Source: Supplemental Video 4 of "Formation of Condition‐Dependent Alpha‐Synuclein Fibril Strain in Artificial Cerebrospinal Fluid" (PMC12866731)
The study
The authors let purified recombinant alpha-synuclein aggregate in a test tube, in phosphate buffer (PB) or in artificial cerebrospinal fluid (aCSF), which also contains calcium, magnesium and human serum albumin among other components. They compare the resulting fibrils and test how the surrounding liquid affects them. No cells are filmed here.

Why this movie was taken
Fibrils formed in aCSF were adsorbed onto APTES-functionalized mica, washed with aCSF and imaged in liquid by high-speed atomic force microscopy in tapping mode. Some movies were taken in PB, without albumin; this one appears to belong to the control pair, presumably kept in aCSF. The text does not spell out the liquid for each file, so this is not certain. Single panel, no fluorescent marker; the brown-to-gold scale presumably shows height, brighter being higher. The printed clock runs from 0 to 560 s over 113 frames, about 5 s apart. Scale bar 200 nm.

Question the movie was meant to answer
What, if anything, happens to the shape, length and position of individual fibrils over about 9 min in this liquid?

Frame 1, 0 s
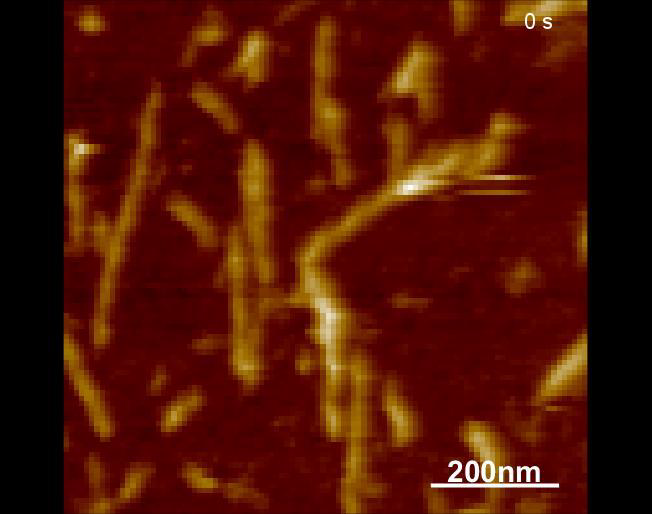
Alpha-synuclein fibrils lie adsorbed on mica under liquid. From other work, each is a stack of monomers folded into cross-beta layers, about 0.5 nm per layer and held by backbone hydrogen bonds. Fibrils grow or shrink mainly at their ends, and disordered tails form a fuzzy coat around the core. The acidic C-terminal tails can bind calcium and are probably drawn to the positively charged APTES surface. Calcium, magnesium and albumin could therefore alter how fibrils hold together, pair or stick. The movie tests whether formed fibrils keep their shape, length and place in this liquid, presumably aCSF. Washing probably left little free monomer, so much elongation is not expected.

At the start the population is mixed: mostly straight, stiff rods, from fragments under 100 nm to a fibril of roughly 400 nm, with some small low deposits of uncertain identity. Several fibrils lie side by side or overlap, and the tallest points occur within such clusters. A central assembly bends sharply; this could be one kinked fibril or two meeting end to end. Streaks beside its upper arm suggest a loosely held segment moving under the tip. Twist and protofilaments are not resolved, and one frame cannot show stability.

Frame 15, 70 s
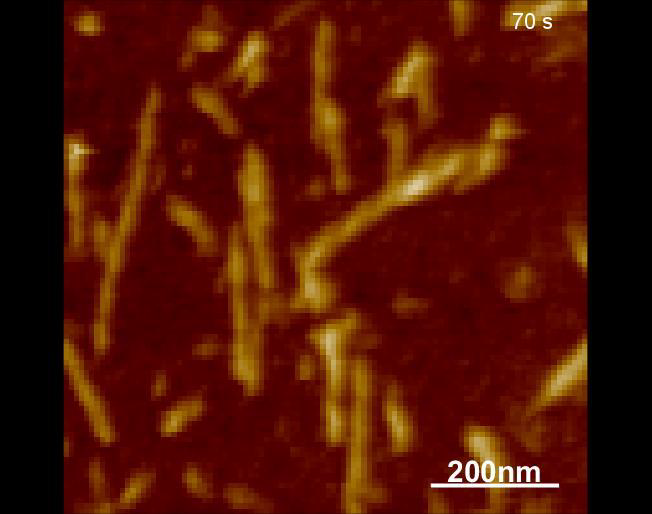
The bent central assembly comes apart just below its kink, in the 15 s scan. Its tall lower arm is continuous at 0-10 s; from 20 s a narrow gap about 20 nm wide splits it. The tallest part of that arm was at the break site and is lost there, while the upper piece now ends in a blunt knob and the lower piece in a small sideways hook. Either a strained fibril snapped across its cross-beta stack, or two overlapping fibrils lost contact, the hook being a displaced piece of that junction. The scanning tip could have triggered either. Afterwards both new ends hold their place to 70 s, so no rapid loss of monomer from them is visible.

Other weakly held material also gives way early. A short, low fibril near the lower edge separates into two pieces by 10 s, with a streak at the split in the 5 s scan that suggests tip contact. A fibril cut off by the right edge tilts inward at about 40 s and stays so. Most longer fibrils keep their length and arrangement, apart from a small shared drift, so they remain well anchored. The streaks beside the upper arm did not recur, which weakens the idea of a persistently loose segment.

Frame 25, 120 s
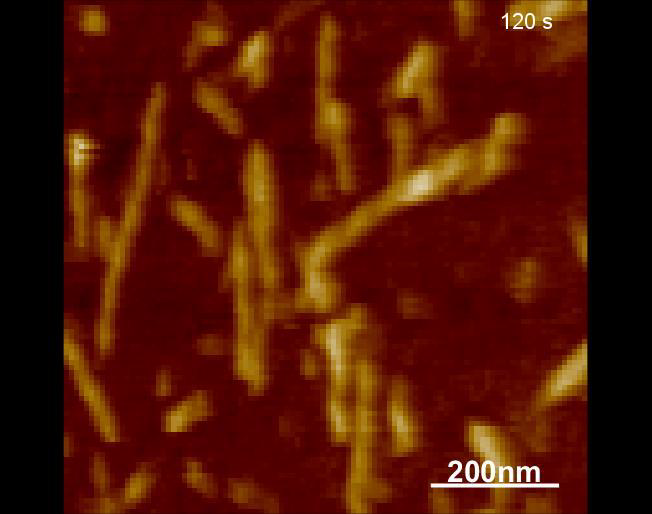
The fibrils are essentially stable over these 50 s: no new break appears, and none visibly grows, dissolves or detaches. The two ends made by the earlier rupture still face each other across the gap, neither rejoining nor receding. One scan pixel is about 8 nm, or some 16 cross-beta layers, so slower exchange of monomers at the ends would go unseen. The rupture therefore looks like a single local failure rather than the start of progressive disassembly. About ten further scans cause no more breaks, so if the tip triggered it, that site was probably unusually weak.

The upper piece keeps its sharp bend without the lower arm, so a continuous connection to that arm is not needed to hold it. Surface anchoring or a fixed junction probably does. Low material still spans from its blunt end to the neighbouring fibril pair, identity unknown. Outlines thicken slightly and gradually from about 80 s, across the whole field, suggesting a change in tip or contact rather than deposition.

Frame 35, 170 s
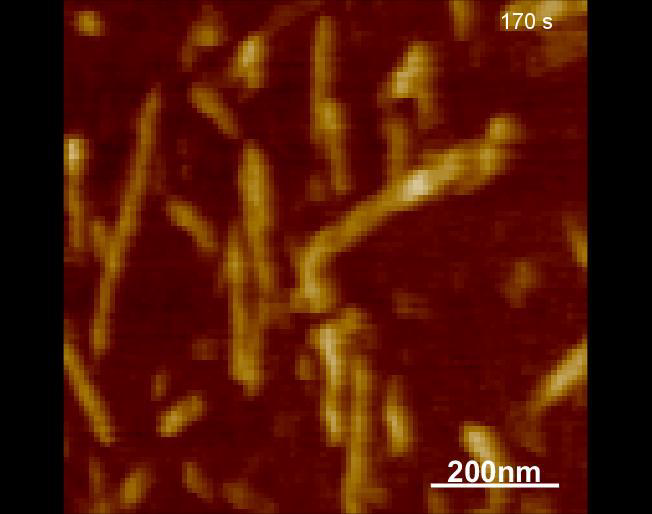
The fibrils again hold their length, shape and place, with no new break, loss or arrival in these 50 s. All of them shift together by about one pixel, which is stage drift rather than fibrils sliding over the mica, so their spacing is unchanged.

The two ruptured ends have now faced each other for well over two minutes without visible shortening or rejoining. Over the 100 s since 70 s, a net change of more than one or two pixels would show, so any net loss or gain at these ends is probably below about 0.4 cross-beta layers per second. Slower exchange remains possible.

The bent piece keeps its angle, and its low bridge to the neighbouring fibril pair persists, as do most small deposits. Even this low material is therefore bound rather than drifting in the liquid. Continued scanning without further damage strengthens the view that the early break was a local weak point, though anchoring to the surface may itself help hold the fibrils still.

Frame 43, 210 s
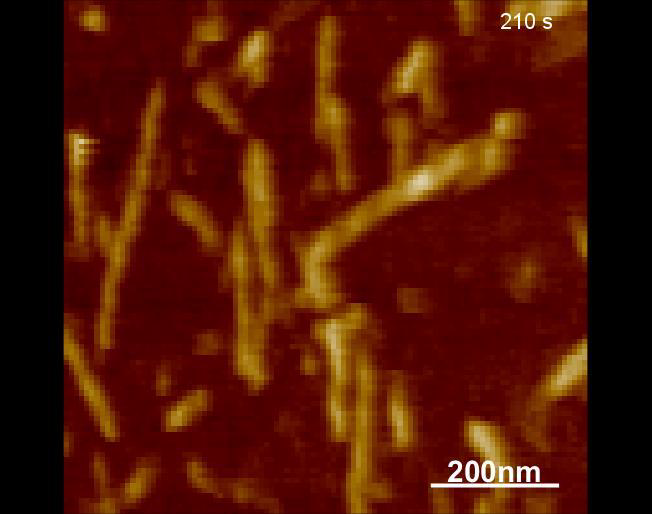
The longer fibrils stay intact and anchored over these 40 s: none visibly breaks, elongates, shortens or leaves the surface, and the small common shift is drift. The two ruptured ends still face each other about three minutes after separating. With the same one-to-two-pixel limit, any net loss or gain there is now probably below about 0.2 layers per second, so a freshly exposed end does not start fast unravelling.

One small piece does move. At the lower margin, among short fragments near the lower right corner, low material jumps a little farther into the field at 205 s and stays there, so small pieces are not all tightly held.

Some ends may be less firmly held than the shafts. The tall end of the fibril at the left edge alternates in height between scan lines at 210 s, and the knob on the bent piece's upper arm does so briefly at 195 s. Both keep their place, so this is probably slight wobble under the tip, or poor tip tracking over a tall feature, rather than detachment.

The gap in the short low fibril near the lower edge is fainter at 210 s, so its two pieces may still touch.

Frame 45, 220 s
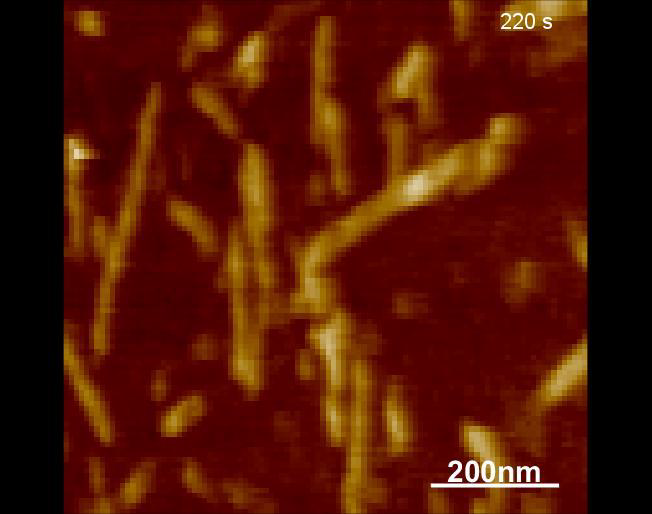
The lower piece's ruptured end rearranges, the first clear local change in the central assembly since the break. Its sideways hook, about 40 nm long and still present at 210 s, is gone by the 215 s scan. At 220 s the end instead has a compact tall head with a short projection toward the blunt end of the bent piece. The faint low patch beside the shaft was already there before and is unchanged, so it is not the hook fallen flat.

The hook was probably a stub only weakly joined to the shaft, which either swung toward the upper piece or partly broke away. The tip may have pushed it, since the change fits within one scan. The shaft below keeps its place, so this is not progressive unravelling from the end.

The two ends now nearly touch through material of intermediate height. Tip broadening can merge such close objects, so this does not show that the cross-beta stack has rejoined. Elsewhere the fibrils are unchanged apart from drift.

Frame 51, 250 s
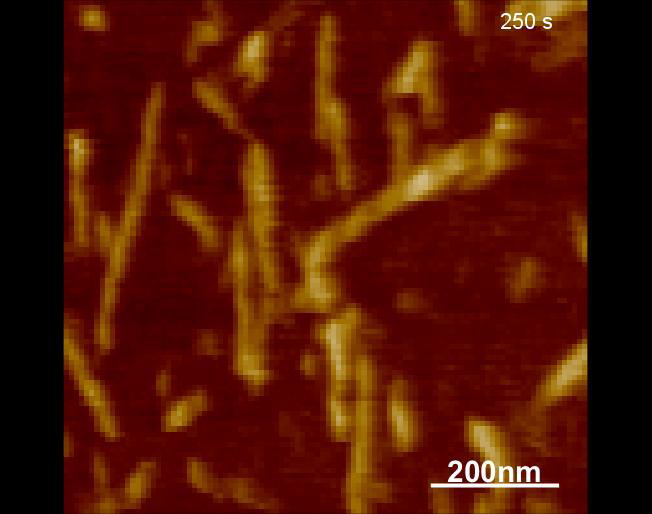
The longer fibrils keep their length, bends and anchorage over these 30 s. At 240 and 245 s they seem to swell and trail to one side, but all tall features do so together and recover by 250 s, so the tip was tracking poorly rather than the fibrils loosening or fusing.

The stub on the lower piece's ruptured end swings back. Its sideways position refills slowly from about 230 s, and at 250 s the projection again leans away from the bent piece, close to where the hook lay before 215 s, though a little lower. The stub was therefore not lost at 215 s; it is a loosely jointed piece that moves between two positions. The intermediate scans are partly blurred, so the exact moment is uncertain. A narrow dip still separates this end from the bent piece, which argues against the cross-beta stack having rejoined.

At 250 s a short fibril near the upper left seems to touch the top of the neighbouring pair through a thin thread. This extra 20 nm or so appears just as outlines sharpen, so it is probably low material now resolved rather than growth. The small low deposits also stay bound.

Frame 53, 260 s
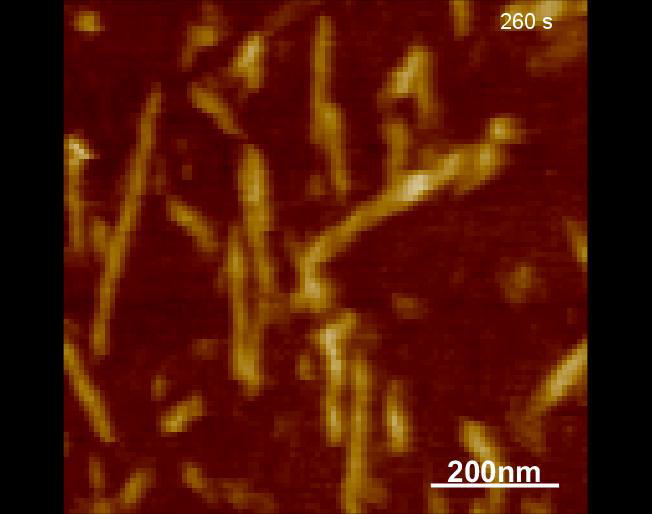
The longer fibrils again stay intact and anchored over these 10 s; their small shared shift is drift. One thick short fibril in the lower right begins to lose height near its upper end at 260 s, while outlines elsewhere stay sharp, so this is probably a local loss or tilting of material rather than poor tracking.

The fine thread between the short upper-left fibril and the neighbouring pair does not last: it is gone by 255 s, and only a faint stub shows at 260 s, with a gap before the pair. The earlier reading of it as stable low material now resolved looks less likely. It was probably a flexible tail or loosely bound scrap that the tip caught on one scan, or a tracking error. Either way, the fibril's main shaft neither grew nor shrank.

The tall end of the fibril at the left edge is compact at 255 s but jagged and spread sideways at 260 s, while its shaft holds its place. This repeats the behaviour at 210 s, which fits a raised, loosely held end moving under the tip, though poor tracking over a tall feature remains possible.

The lower piece's stub stays in its sideways position, and a low gap still separates this end from the bent piece, so they have not rejoined.

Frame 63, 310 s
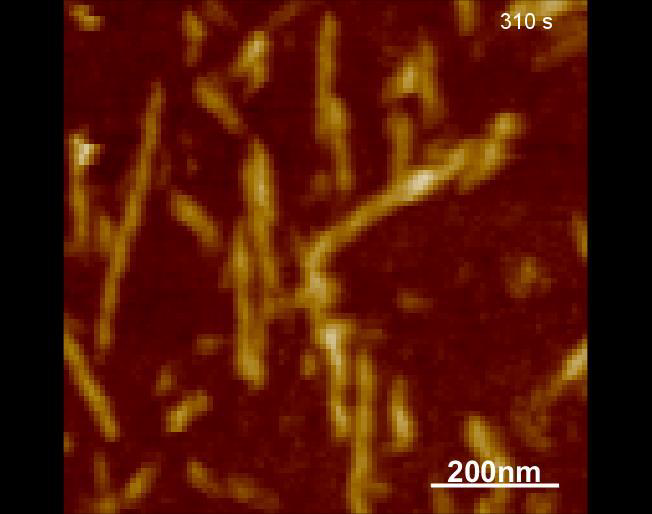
Weakly held material gives way at several separate places within these 50 s, while the long shafts hold. At 265-275 s the fibril entering from the right edge loses the height of its inner tip over roughly 50 nm, leaving only low material, and the thick short fibril beside it becomes lower and narrower. At 275 s the upper part of a short oblique fibril in the upper-right cluster disappears in a single scan. A small fragment near the top edge, beside the short upper-left fibrils, turns from oblique to nearly upright at 275-280 s. The small deposit in the upper-left corner starts to jump back and forth from 275 s.

The stub on the lower piece's ruptured end joins in: it swings from sideways to pointing at the bent piece at 275 s, and is gone from there at 300 s. In that same scan intermediate-height material appears on the other side of the gap, linking the two ends. The stub probably flipped across and now bridges them. The link stays lower than either end, so a rejoined cross-beta stack is not shown.

Such clustering in time, soon after the poor tracking at 240-245 s, suggests a change in tip force or tip contact rather than slow chemistry of the fibrils, but force is not recorded. A sideways streak at the right-edge tip at 265 s fits tip contact. The places affected are ends, overlaps and small pieces, as expected if these adhere least.

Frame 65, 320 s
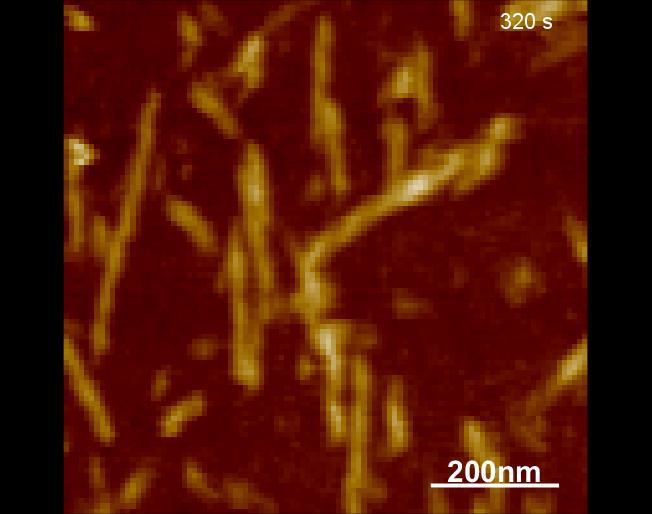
The fibrils stay intact and anchored over these 10 s: none breaks, lengthens, shortens or leaves, and their small shared shift is drift. Undisturbed ends, such as those of the long straight fibril on the left, have now kept their place relative to neighbours for minutes. Any net monomer exchange there is therefore probably slower than a fraction of a layer per second. Only the small deposit in the upper-left corner is still moving, drawn out between its old and new places from scan to scan, as a short, poorly anchored piece would be.

The lower piece's ruptured end is quiet for now, keeping its compact head and the low patch beside it through all three scans. The intermediate-height link to the bent piece also persists in each, so the two ends are more likely in real contact than brought together by a single bad scan. The link is still lower than either end, and tip broadening could add to it, so end-to-end contact or trapped disordered material fits better than a rejoined cross-beta stack.

The tall end at the left edge again changes outline between scans while its shaft stays put, consistent with the wobble or poor tracking noted earlier.

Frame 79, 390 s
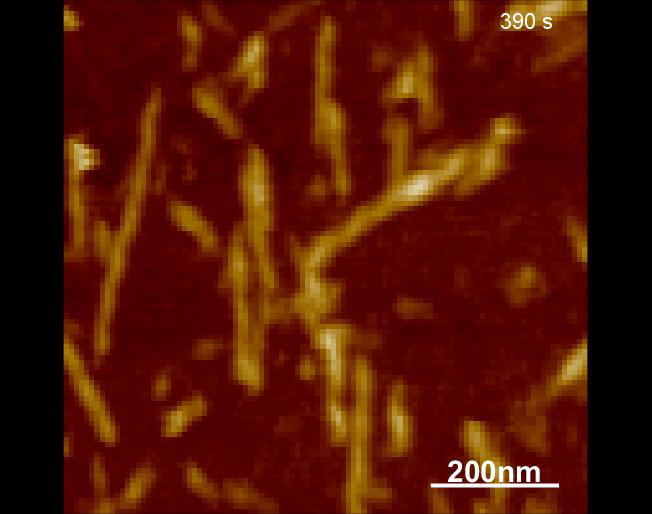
The fibrils pass these 70 s without a visible break, growth, dissolution or detachment, and their spacing holds apart from small shared drift. The long straight fibril on the left has now kept its length for 390 s. With the same one-to-two-pixel limit, any net monomer gain or loss along it is probably below about 0.1 cross-beta layers per second.

The loose pieces come to rest. The deposit in the upper-left corner settles about 30 nm from its old place by 330-335 s and stays there, and the small fragment near the top edge remains upright, so its earlier turn was lasting. Both have probably found better contact with the surface.

The lower piece's ruptured end, restless from 215 to 300 s, has settled too. Its compact head stays put and the projection seen earlier does not return, while the low patch beside it changes only faintly. Intermediate-height material still links this end to the bent piece, favouring lasting contact, though not a rejoined stack. Adsorption may contribute to this stability, so the liquid alone cannot be credited.

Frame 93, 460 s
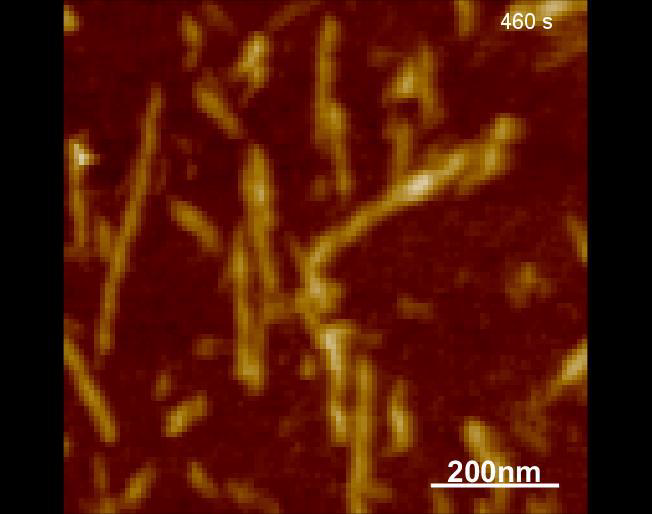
The fibrils remain intact and anchored through another 70 s: none visibly breaks, lengthens, shortens, slides or leaves, apart from a shared drift of about one pixel. The early rupture has not spread along either piece after more than 80 further scans, which supports a local weak point rather than a general loosening of the cross-beta stacks. The hydrogen-bonded cores are probably holding, with surface adsorption helping.

The lower piece's compact head stays joined to the bent piece by the same intermediate-height material in every scan. Contact has now lasted about 150 s without the link rising to the height of either end, so touching ends or trapped disordered material still fits better than a healed core.

Only the tall end at the left edge is restless, changing between compact, jagged and pointed outlines while its shaft stays put. The change reverses from scan to scan without net loss, so wobble or poor tip tracking fits better than disassembly.

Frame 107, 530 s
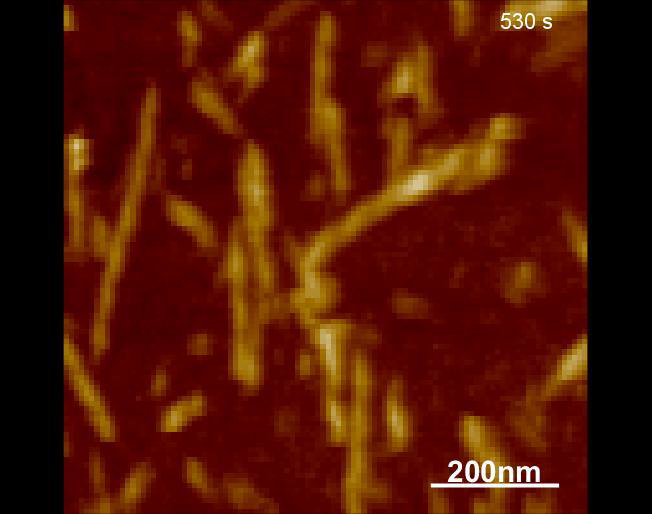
The fibrils show no lasting change over these 70 s. None visibly breaks, lengthens, dissolves, slides or detaches, and their small shared shift is drift. The long shafts at 530 s are those adsorbed at the start; the differences are the early rupture and the local losses and shifts of ends and small pieces that clustered mainly between 260 and 335 s. Nothing has followed them for over three minutes of continued scanning, so they did not begin a progressive breakdown. The cross-beta cores therefore hold in this liquid, though the surface probably steadies them, and slow monomer exchange at the ends would still be missed.

The ruptured ends remain linked by lower, intermediate-height material, now for about 230 s. If the break had exposed strongly reactive ends, the link might have filled in or the ends receded, and neither is visible. With little free monomer probably left after washing, the lack of regrowth is expected.

The tall end at the left edge again varies between spread and compact outlines, and is compact at 530 s without net loss, so wobble or poor tracking still fits best. The small low deposits also stay bound.

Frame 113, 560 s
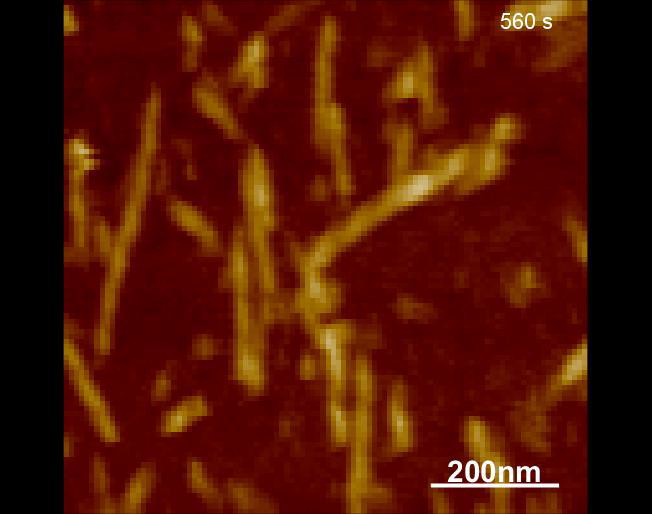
The fibrils end the movie as they have spent most of it, intact and anchored: over these last 30 s none visibly breaks, grows, shortens or leaves, and the small shared shift is drift. The long straight fibril on the left has kept its length for the full 560 s. With the same one-to-two-pixel limit, any net monomer gain or loss is probably below about 0.07 cross-beta layers per second, although balanced exchange would go unseen.

The ruptured ends stay linked by material lower than either end, so contact still fits better than a healed core. The tall end at the left edge switches between compact and jagged several times while its shaft holds still, as a loose end or poor tracking would.

Overall, this liquid, presumably aCSF, causes no visible general disassembly within 9 min. The exceptions are local: the early rupture, the lost tip height of the fibril at the right edge, the altered upper-right cluster and a few small pieces that turned or shifted. They came in short bursts and then stopped, which fits disturbance by the tip better than steady dissolution. Adsorption to the mica probably contributes to the stability.

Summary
Alpha-synuclein fibrils are stacks of cross-beta monomers that exchange material mainly at their ends. Here they lie adsorbed on mica, and the long ones keep their length, shape and place for 560 s, apart from small common drift. Change comes in short local bursts. Early on, the bent central assembly separates at its tallest stretch in the 15 s scan, a short low fibril near the lower edge splits by 10 s, and a fibril at the right edge tilts by 40 s. The new central ends do not visibly unravel. A stub on one of them swings away at 215 s, back by about 250 s, away again at 275 s, and at 300 s gives way to lower material that links the two ends to the end of the movie.

The largest burst runs from 260 to 335 s, soon after two poorly tracked scans at 240-245 s. The right-edge fibril loses its inner tip height over about 50 nm, a thick short fibril beside it becomes lower, an oblique fibril in the upper-right cluster loses or moves its upper part, a top-edge fragment turns, and an upper-left deposit shifts about 30 nm. After 335 s only the tall end at the left edge still varies. Cross-beta bonding probably keeps the shafts intact, and surface adhesion probably keeps them in place.

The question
In this liquid, most individual fibrils do not visibly change shape, length or position over about 9 min. Frames 0 and 560 s show this best: the long straight fibril on the left, the neighbouring pair and the bent arm match apart from drift. Exceptions are the early break (absent at 10 s, present at 20 s), the later contact (from 300 s), and the ends and small pieces altered between 260 and 335 s.

The movie answers the descriptive question clearly at about 8 nm per scan pixel. It only partly answers what the liquid does: the liquid's identity is uncertain, slow or balanced exchange is invisible, and surface and tip may stabilise or break fibrils. Supplemental Video 3 is not an independent repeat. It overlaps the left side of this field at the same clock times, so the two are adjacent views of one recording; it continues to 935 s and again shows stable shafts. Supplemental Video 1, whose liquid the file does not state, looks very different, with fibrils fragmenting and turning into loose streaks within 160 s. Elsewhere, chaperones removed monomers from alpha-synuclein fibril ends only with ATP and three cooperating proteins (PMC8516981), which fits the lack of visible shortening here.

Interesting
First, breaks and losses fall at a tall junction near a bend, at tips, overlaps and small pieces, and do not spread. I am confident of the changes, not of their cause. Their clustering after poor tracking points to the tip. Recording tapping force and counting losses at bends, overlaps and straight shafts would test it.

Second, the separated ends regain contact in a single scan, just as a swinging stub vanishes from its old place. The stub probably flipped across the gap and now bridges it; healing of the core is unlikely, since the link stays low. Sharper tips and faster scans would test this, and calcium removal or tail-truncated protein would show whether tails hold the contact.

Third, short pieces turn or shift while long fibrils stay put, suggesting that adhesion grows with contact length. In Video 3 the restless tall end itself disappears at about 605-625 s while its shaft remains, so it was probably a separately attached piece. The sample is small and the tip may push such pieces. Tracking many fragments by length, at several forces and on other surfaces, would test this; anti-albumin labelling could identify the low deposits.

